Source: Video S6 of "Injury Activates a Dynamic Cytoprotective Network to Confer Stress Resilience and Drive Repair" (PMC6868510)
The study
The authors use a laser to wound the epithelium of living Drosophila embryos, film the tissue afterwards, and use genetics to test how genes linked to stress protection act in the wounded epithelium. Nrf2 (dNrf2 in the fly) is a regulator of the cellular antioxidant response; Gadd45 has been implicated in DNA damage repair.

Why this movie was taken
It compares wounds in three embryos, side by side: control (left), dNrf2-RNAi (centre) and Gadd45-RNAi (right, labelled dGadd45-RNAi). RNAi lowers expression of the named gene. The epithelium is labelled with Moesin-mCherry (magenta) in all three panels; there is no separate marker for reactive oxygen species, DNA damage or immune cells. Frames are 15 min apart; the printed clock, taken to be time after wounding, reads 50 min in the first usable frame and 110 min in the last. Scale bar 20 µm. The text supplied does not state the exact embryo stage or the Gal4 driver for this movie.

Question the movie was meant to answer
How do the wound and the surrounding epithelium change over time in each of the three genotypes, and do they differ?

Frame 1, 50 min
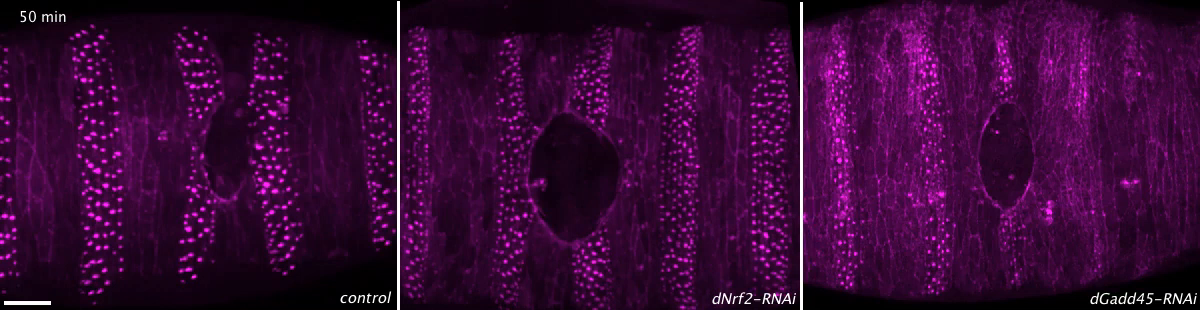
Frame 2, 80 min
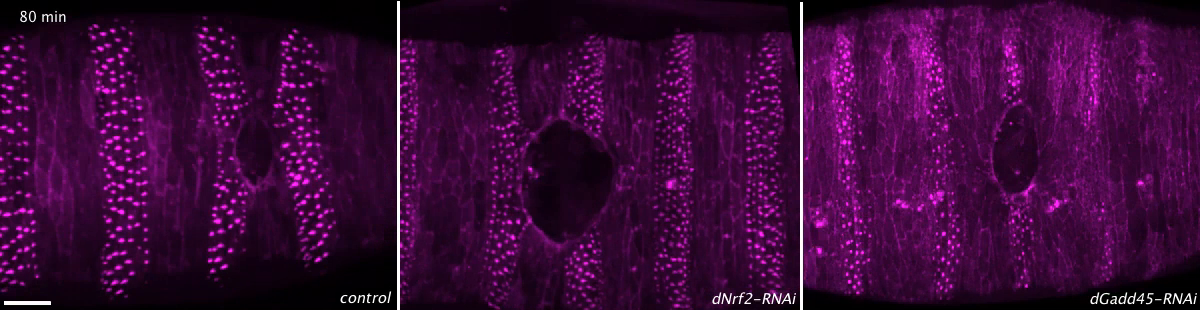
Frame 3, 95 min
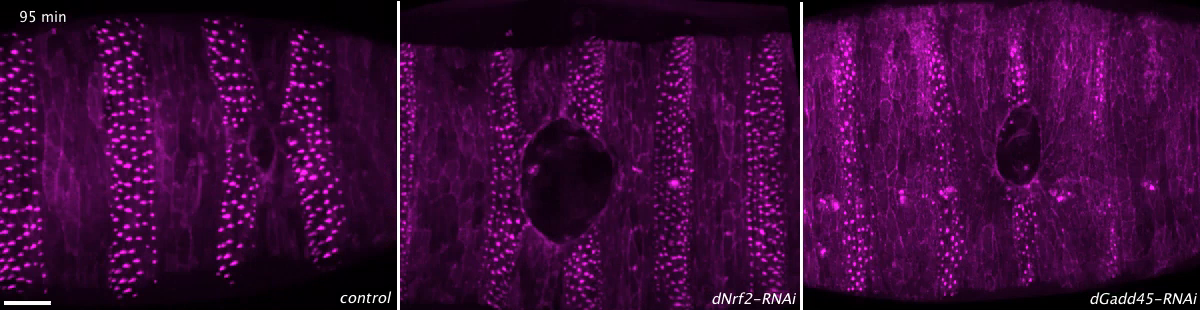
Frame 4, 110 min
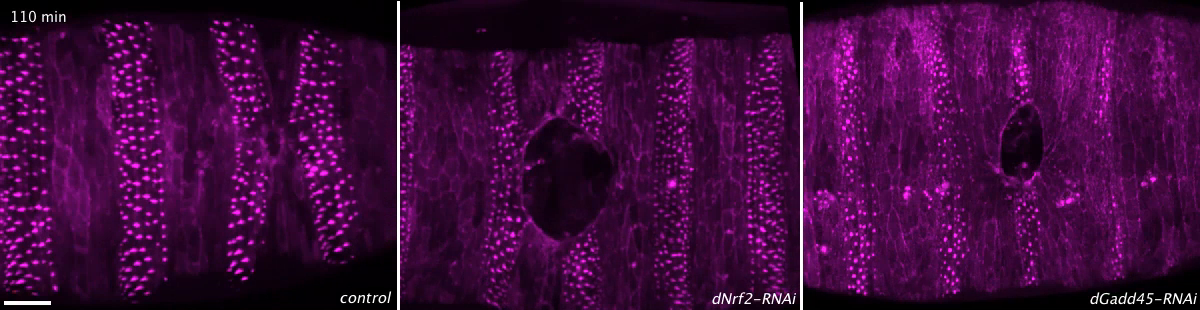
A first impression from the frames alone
Stalled dNrf2-RNAi edge cells keep an actin-rich rim for an hour. Frames: the margin keeps a Moesin-mCherry rim from 50 to 110 min, yet the gap goes only from about 39 by 55 to 38 by 52 µm, no more than the compaction of the unwounded belts. Established: a contractile actomyosin cable and edge protrusions normally drive closure of such wounds. Inference: these cells can still assemble cortical actin, so the failure may lie in myosin activity, crawling, or the ability of following cells to stretch. The persistent rim also argues against simple loss of all edge cells. A larger starting wound remains a partial alternative.

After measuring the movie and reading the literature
Stalled dNrf2-RNAi wound keeps a patchy actin rim
In one fly embryo with the antioxidant regulator Nrf2 knocked down, the wound stayed almost the same size for an hour while about half of its edge kept an actin-rich rim; the paper already reports slow closure after such a rim forms, and why this wound stalls was not tested.

What is untested comes first: there is one dNrf2-RNAi wound, four time points, and no marker of myosin, tension or protrusions. No cause of the stall can be drawn from this movie, and no other movie of the paper that I opened shows the genotype.

The stall is real in 1 of 1 wound. Its area goes from 1549 to 1486 um2 in an hour, 4% less, while the same tracing finds a 94% fall in the control and 41% in Gadd45-RNAi. The reader's allowance for compaction of unwounded belts is not supported: their spacing changes both ways by 1-2 um.

The rim is real on part of the edge. Measured alike in eight octants against random unwounded segments, four octants on the left and top exceed the noise limit in 4 of 4 frames. The right octant does so in none. The number above the limit is 7, 5, 4, 6 of 8, so there is no steady loss. An earlier test on hand-chosen arcs suggested fading on the right. The octant test did not bear this out, and the right side is fainter in 3 of 3 embryos, so I withdraw that reading. The rim test also failed in the control, whose bright denticles hide a rim that is visible by eye, so I cannot say the dNrf2 rim is weaker or stronger than normal.

The paper reports the main point: knockdown wounds assemble a robust cable, yet the sheet advances too slowly. It adds that the cable had been lost by 120 min. Its inset for what appears to be this embryo shows a faint stretch and remaining bright signal at lower left. At movie resolution 6 of 8 octants still stand out at the last time point. 'Lost' may be stronger than this example shows, but one embryo cannot correct a figure drawn from many.

This wound is also not typical. The plotted dNrf2-RNAi mean falls steadily to about 25-30 um near 110 min; this one is 52 um tall. Starting size is an unlikely reason, since the 10 min outlines are nearly equal in height. Knockdown is partial in whole embryos.

The reader's mechanisms, weak myosin, poor crawling or stiff followers, remain possible. A normal cable with slow advance is known when cells behind it lack myosin, and halted or re-expanding wounds are known in Drp1 mutants. What is left as new is small: one stalled wound retaining about half of its rim. I score it low.

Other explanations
(a) Rim present but not contractile, crawling impaired, or following cells unable to stretch (first reader): about 0.35 as a contributor; untested. For: rim without advance; blocking myosin in cells behind a normal cable slows wound advance (PMC3994776). Against: nothing measured here separates these. The Gadd45-RNAi wound also has a rim (5, 6, 5, 2 of 8 octants) yet shrinks 41%.
(b) Larger starting wound: about 0.1. Against: by eye, 10 min outlines in Fig 5 are about equal in height (control 237, dNrf2 235, Gadd45 233 px at similar bar lengths) and plotted means at 10 min are not significantly different. For: the dNrf2 outline is about 13% wider.
(c) An extreme or unhealthy embryo: about 0.4 as a contributor. For: plotted dNrf2 mean diameter falls steadily from about 66 um to about 25-30 um near 110 min and about 7 um by 160 min, against 52 um here. Against: bars are stated as SEM with n > 20, so individual spread is wider.
(d) Artefact: about 0.05 for the stall, about 0.6 for right-side fading. Net bleaching is excluded, since panel mean rises 58.5 to 63.3; curvature, focus and compression are not.
(e) Actual cable breakdown as in the paper: about 0.3 at this embryo's last frame. For: single right arc 2.00 to 1.49, bottom octant 3.55 to 1.05 (denticles present), Fig 5C'' inset. Against: 6 of 8 octants above noise at 110 min.

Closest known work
PMC6868510 (source; opened): nearest. Same phenotype and apparently same embryo. Left as new: only that 4 of 8 octants keep a rim to the last frame in one embryo, where the legend says the cable had been lost.
PMC7225088 (opened): Drp1 mutant Drosophila embryo wounds start at normal size and close slowly; 3 of 13 contract for about 40 min, re-expand, then contract again. Same tissue and marker, redox link, halted closure. Differs: ROS and edge F-actin are reduced.
PMC3994776 (opened): myosin knockdown behind a normal cable slows advance, so a normal cable with poor closure is known. No Nrf2.
PMC9616804 and PMC4726503: search openings only, not opened.

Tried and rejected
Whole-margin fraction: contours on unwounded belts scored up to 0.76, so dropped. Thresholding failed on control and Gadd45-RNAi, replaced by edge tracing. Hand-chosen arcs suggested right-side fading; uniform octants with a null did not support it and showed fainter right sides in 3 of 3 embryos, so that claim is withdrawn. Control rim reference: octants failed because of denticles. Edge roughness 0.61-0.71 um, no trend, too coarse for protrusions. Upper-band belt spacing in Gadd45-RNAi unreliable, not used. Searches for Nrf2 with cable or migration found no closer fly wound paper.

